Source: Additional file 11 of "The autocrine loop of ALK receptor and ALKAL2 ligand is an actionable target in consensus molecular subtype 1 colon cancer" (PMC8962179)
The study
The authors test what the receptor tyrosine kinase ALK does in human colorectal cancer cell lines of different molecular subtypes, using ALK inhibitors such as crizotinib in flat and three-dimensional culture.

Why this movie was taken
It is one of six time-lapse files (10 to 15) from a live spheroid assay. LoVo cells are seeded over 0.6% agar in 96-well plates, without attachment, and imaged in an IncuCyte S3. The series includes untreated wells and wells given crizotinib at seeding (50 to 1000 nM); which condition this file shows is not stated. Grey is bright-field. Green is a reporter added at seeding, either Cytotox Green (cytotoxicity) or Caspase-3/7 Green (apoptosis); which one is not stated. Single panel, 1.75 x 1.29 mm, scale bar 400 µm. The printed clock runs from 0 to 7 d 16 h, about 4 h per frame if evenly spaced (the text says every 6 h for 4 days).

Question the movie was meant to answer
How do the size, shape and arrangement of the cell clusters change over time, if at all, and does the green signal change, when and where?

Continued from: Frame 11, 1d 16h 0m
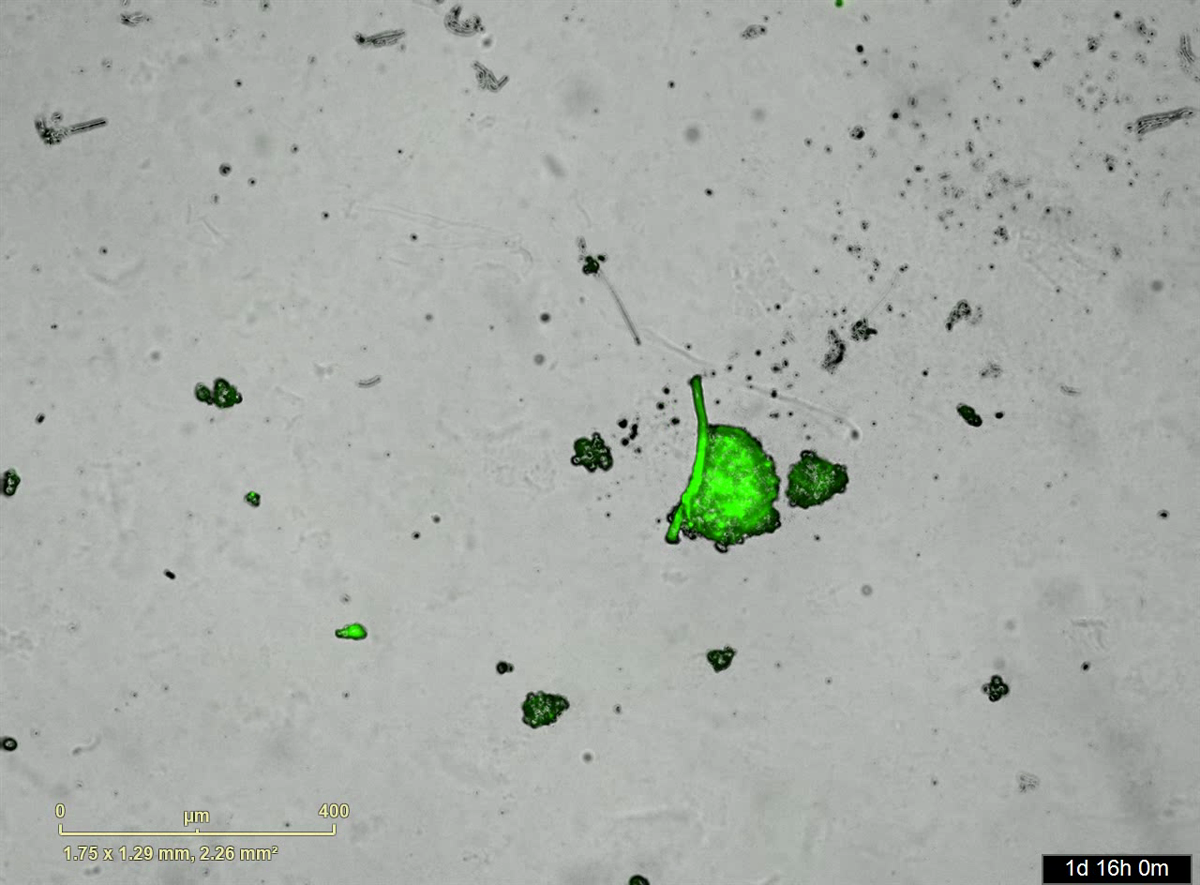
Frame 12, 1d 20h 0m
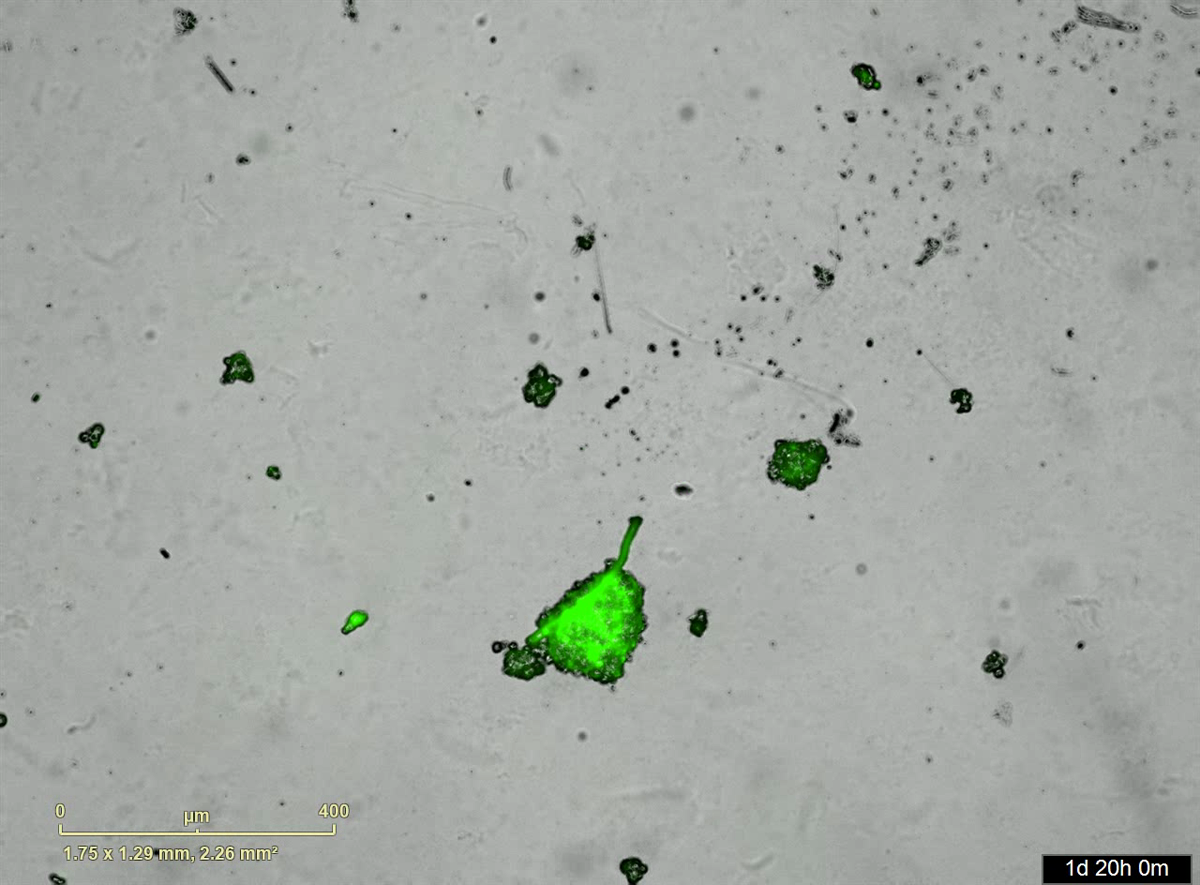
The large LoVo body gains another partner by collision: it travels roughly 280 µm in four hours and now touches a dim cluster at the fibre's lower end. Most small clusters shift less and in other directions, so one uniform current no longer explains the transport; local convection or rolling of the heavier body is more likely. A notch and single cells remain at the junction, so this is docking, perhaps with first cadherin contacts, and not yet fusion.

The fibre now crosses the body with cells on both sides, so the mass has probably rolled around it. That exposes a knobblier rim and could account for the altered outline. The three-cluster mass loses its tapered corner and becomes rounder, while the cluster left of the large body's former site draws in its protruding cells, consistent with cortical tension.

The death reporter stays strongest inside the large body, though the fibre now adds light there. The three-cluster mass brightens slightly, while the docked cluster stays dim.

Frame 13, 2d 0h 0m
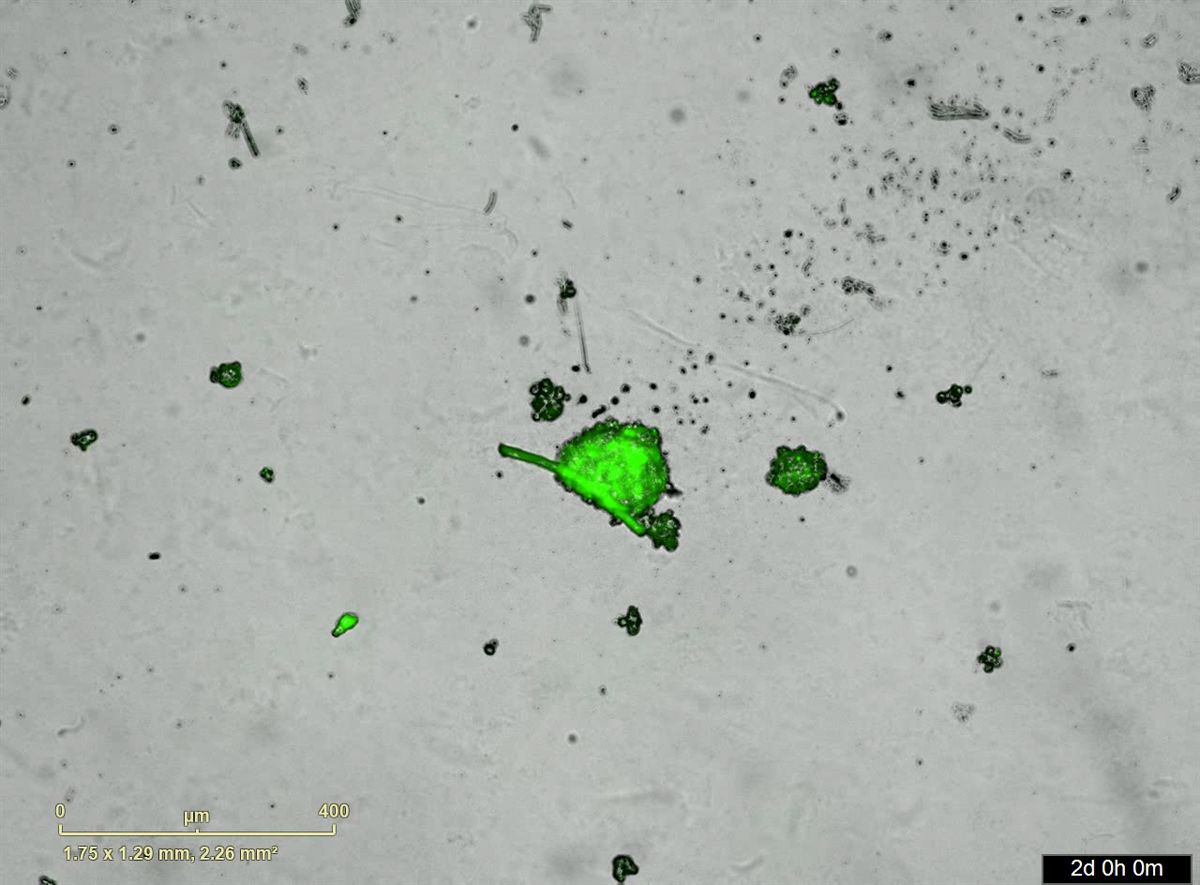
The docked LoVo cluster now proves to be held firmly: it stays at the same end of the fibre while the large body moves about 220 µm back and turns roughly 100° with its fibre. Cadherin contacts could carry that load, though the cluster may be gripping the fibre as much as its neighbours. A small cell pair that only touched the cluster at 1d 20h remains at the old site. It had already lain there separately for most of a day, so brief contact is not enough to make cells adhere. A cleft persists between cluster and body, so fusion has hardly advanced.

The large body shows no clear growth, and its rim is fuller away from the fibre. The cluster now just left of it again has round cells standing out, reversing the tightening noted at 1d 20h, while the upper-left one is rounder.

The death reporter remains strong throughout the large body even with the fibre near its edge, so the cells themselves carry much of the signal. The three-cluster mass now shows a few bright spots, probably individual dying cells, but most small clusters stay dim.

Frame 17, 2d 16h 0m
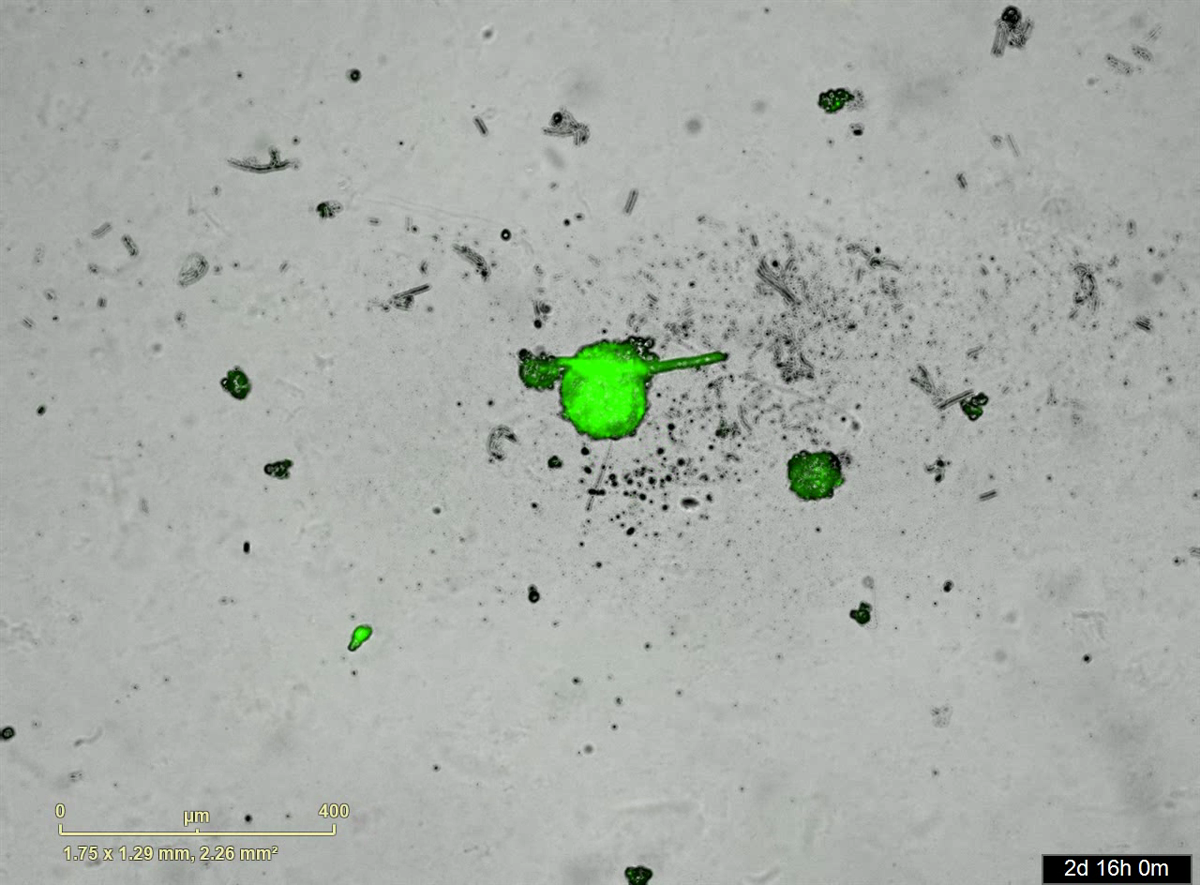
The large LoVo body is rounding up: its angular, knobbly outline becomes an almost circular, smoother one. Its long axis falls from about 160 to 147 µm while the short axis stays near 135 µm, and its footprint shrinks by about 8%. Cadherin contacts under cortical tension would do this, implying that many cells remain alive and contractile, although rolling could foreshorten the mass. It does so while being carried about 400 µm away in four hours and then most of the way back, so it withstands tumbling as one piece. No net growth is evident.

Two small clusters leave their places within the first four hours, and dim round cells appear along the fibre beside the body, so it probably swept them in. The cluster docked at the fibre's end follows every turn but stays separate, with bare fibre visible between it and the body at times. It is therefore held largely by the fibre, weakening my cadherin explanation. Other small clusters drift inward from both sides, as a concave agar surface would favour.

The death reporter becomes brighter and more uniform in the large body. Its summed signal rises by about a tenth despite more of it reaching the display limit, so some new death is likely in addition to packing. The three-cluster mass stays compact, with only fluctuating bright spots, so widespread death has not reached it.

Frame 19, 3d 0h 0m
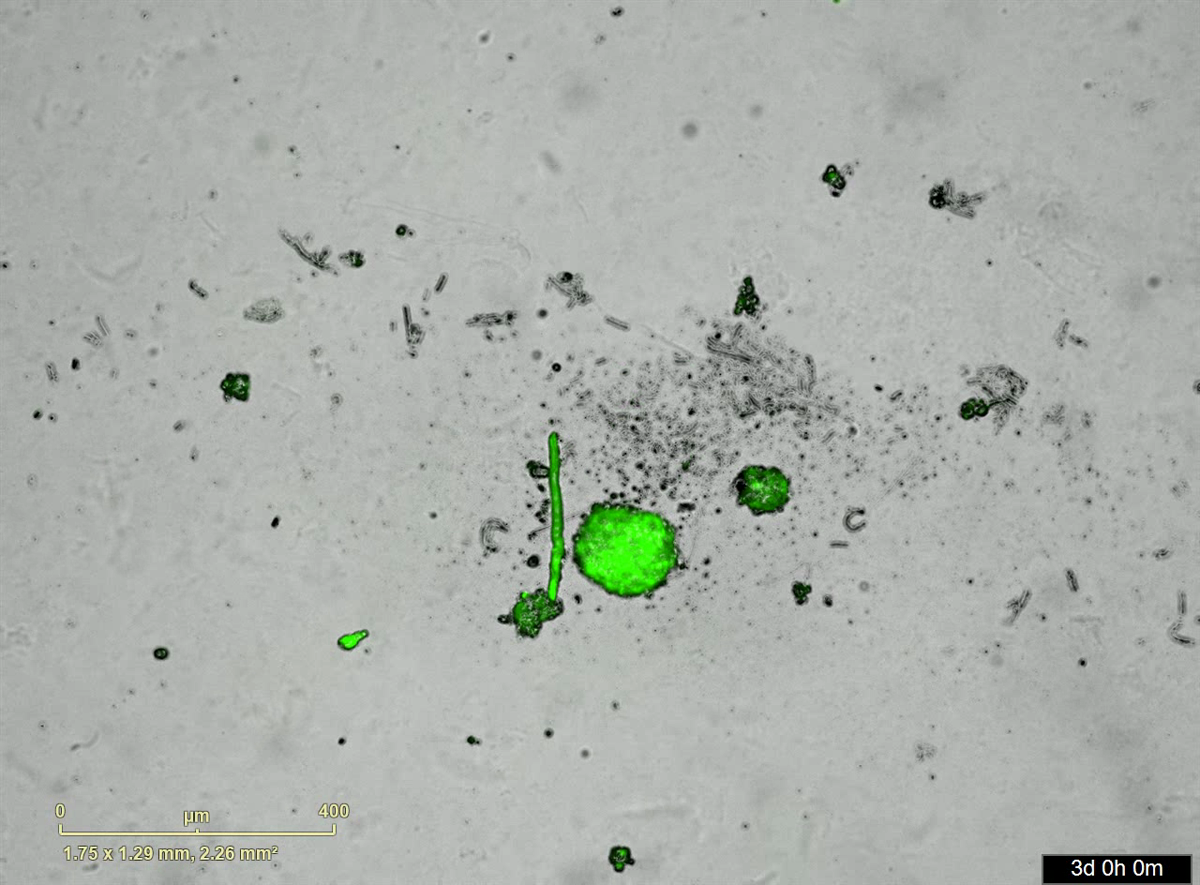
The large LoVo body has come free of the fibre as one intact spheroid, so its cells hold one another more firmly than they hold the fibre. The fibre still lies across one flank at 2d 20h, then stands clear by 3d 0h, leaving an unbroken, nearly circular rim. Contrary to my 1d 20h note, the fibre was therefore probably lying against the body, not threaded through it. The docked cluster leaves with the fibre, confirming that it was held there more than by cadherin contacts with the body. The body is now about 150 by 135 µm, a change that turning could explain, so growth is not established.

Small clusters and the three-cluster mass converge on the body, again fitting a concave agar surface. The mass stays about 80 µm wide, compact but not expanding.

Without any fibre light, the death reporter remains intense across the spheroid, so its cells carry this signal. The three-cluster mass brightens slightly in patches, suggesting limited death, while most small clusters stay dim.

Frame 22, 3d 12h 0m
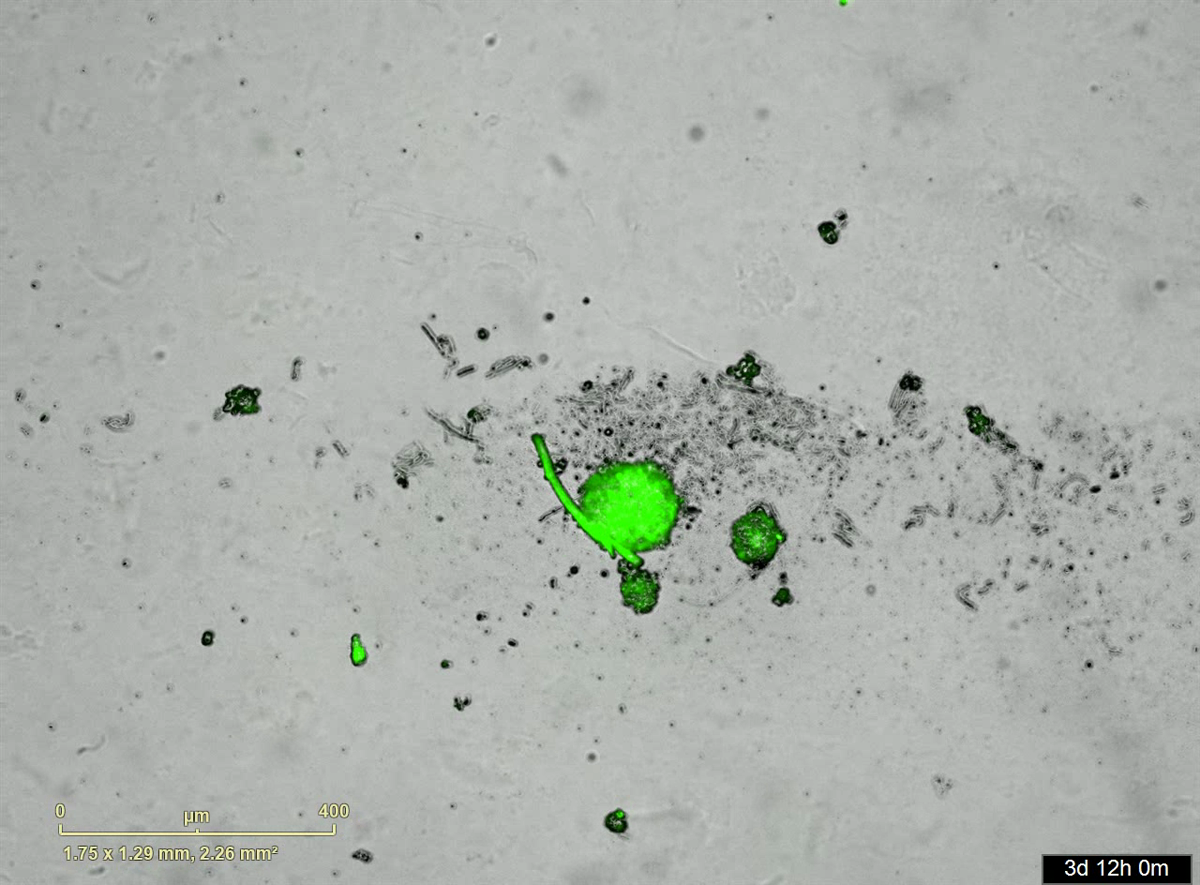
The large LoVo spheroid now behaves as a stable, cohesive body that is neither growing nor coming apart. It stays near 145 by 135 µm for twelve hours, even as the fibre swings back against its flank by 3d 8h. Proliferation may be stalled, or offset by death and further packing; outline alone cannot separate these.

The cluster at the fibre's end is still remodelling. It draws in its ragged arms and becomes a rounder knot about 60 µm across, as cadherin contacts under cortical tension would produce, though turning may contribute. It remains distinct from the spheroid despite close proximity. The three-cluster mass also holds its size but carries more rounded cells at its rim.

Small clusters and inert debris shift toward the centre together, which supports passive transport over migration. The death reporter stays intense in the spheroid, close to its display limit, so further increases could be hidden. The three-cluster mass only fluctuates, with one bright spot at its edge, so death has not generalised there.

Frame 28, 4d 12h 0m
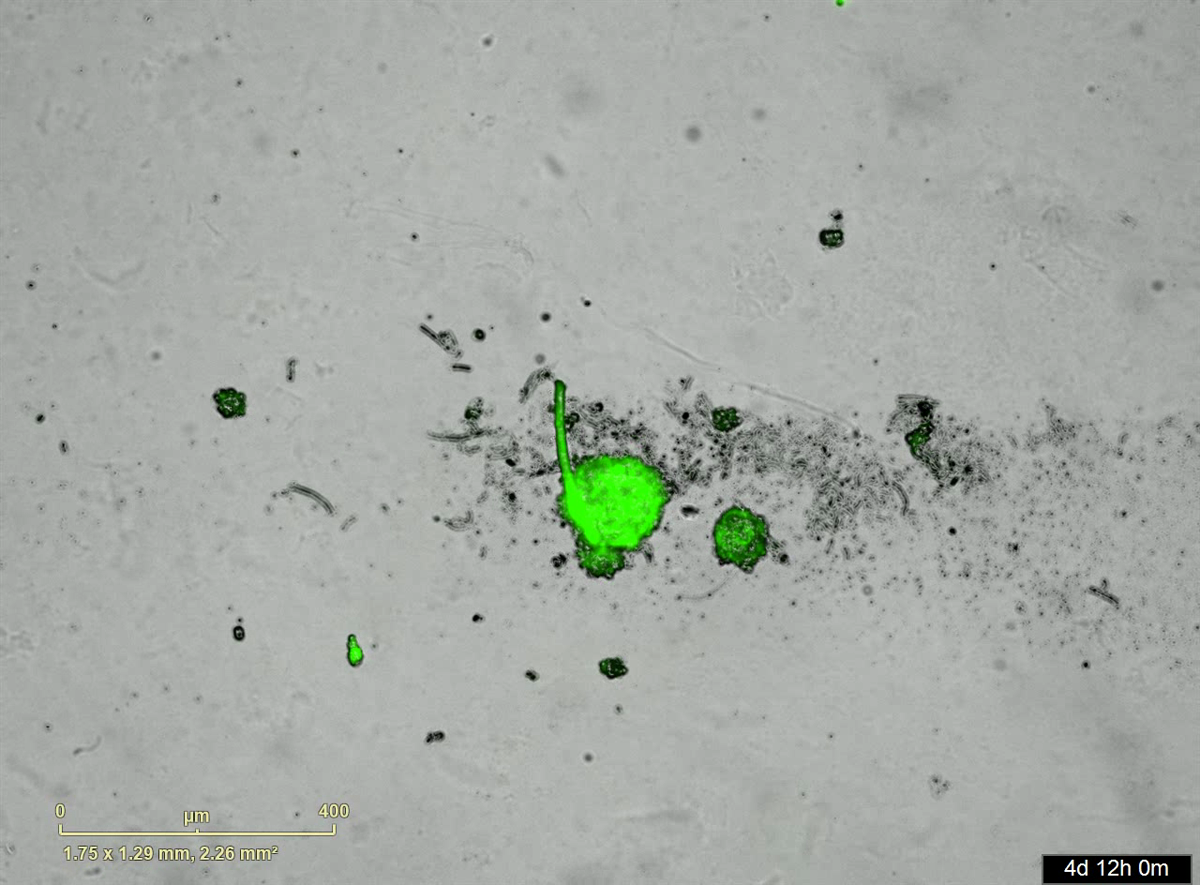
The LoVo spheroid now gains the cluster at the fibre's end as a true neighbour. That cluster first touches the spheroid, then widens along its surface into a cap by 4d 8h, with no bare fibre between them, as cadherin contacts spreading across the interface would produce. The swinging fibre probably brought them together, and overlap could mimic part of this. The cap stays dimmer and indented at its edges, so absorption is incomplete.

The three-cluster mass takes up a small cluster: it hangs from the lower rim until 4d 0h, then is no longer separate, leaving a rounder body. The mass is about 10% wider than at 3d 12h. Recruitment explains part of this, but the small cluster's footprint covers only about half the added area, so flattening, swelling or some division is also possible. Other clusters keep moving inward with debris, one by about 225 µm, continuing passive transport.

The spheroid itself creeps from about 145 to 152 µm in mean width, in small steps across the day. Division, swelling or absorbed cells could cause this slow enlargement, and the fibre on its flank adds a little. Its death reporter remains near the display limit, while the three-cluster mass stays moderate and patchy, so death has not visibly spread after contact.

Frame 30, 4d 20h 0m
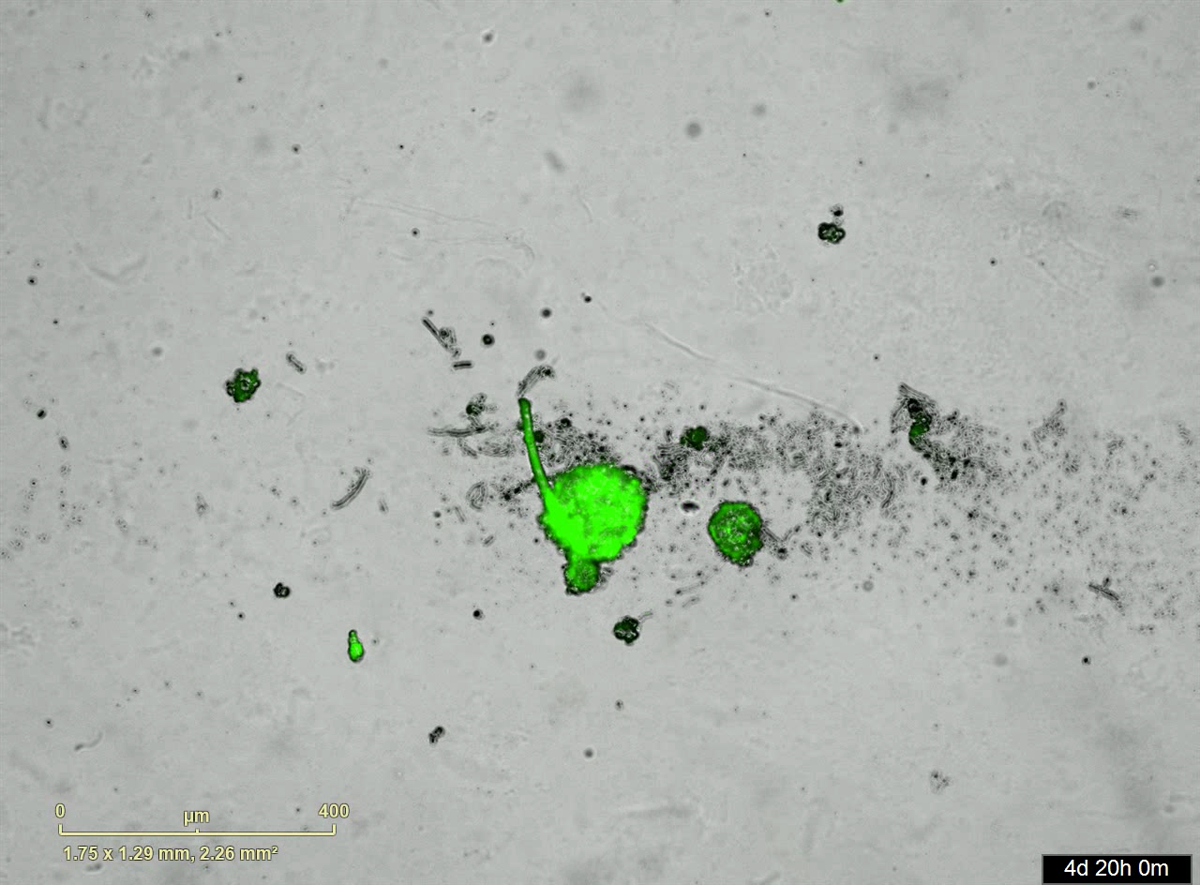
The LoVo spheroid and its captured cluster stay joined, but the cluster is not being absorbed. The spheroid shifts about 85 µm and then back, while the fibre pivots and returns, and the cluster follows throughout. It ends as a rounder knob, about 50 µm wide instead of 70 µm, on a narrower junction. I therefore overstated the spreading cap at 4d 12h: overlap or viewing angle probably contributed. Because the fibre moves with the pair, it may still carry much of the load that cadherin contacts would otherwise bear.

The swing brings the knob within about 30 µm of the three-cluster mass without joining them, so proximity alone is not enough. Smaller clusters still drift inward, by roughly 35–90 µm, consistent with passive transport.

Neither main body shows net growth. The spheroid's death reporter remains near the display limit, whereas the knob and the three-cluster mass stay dimmer, so nearly a day of association has not visibly equalised their signals.

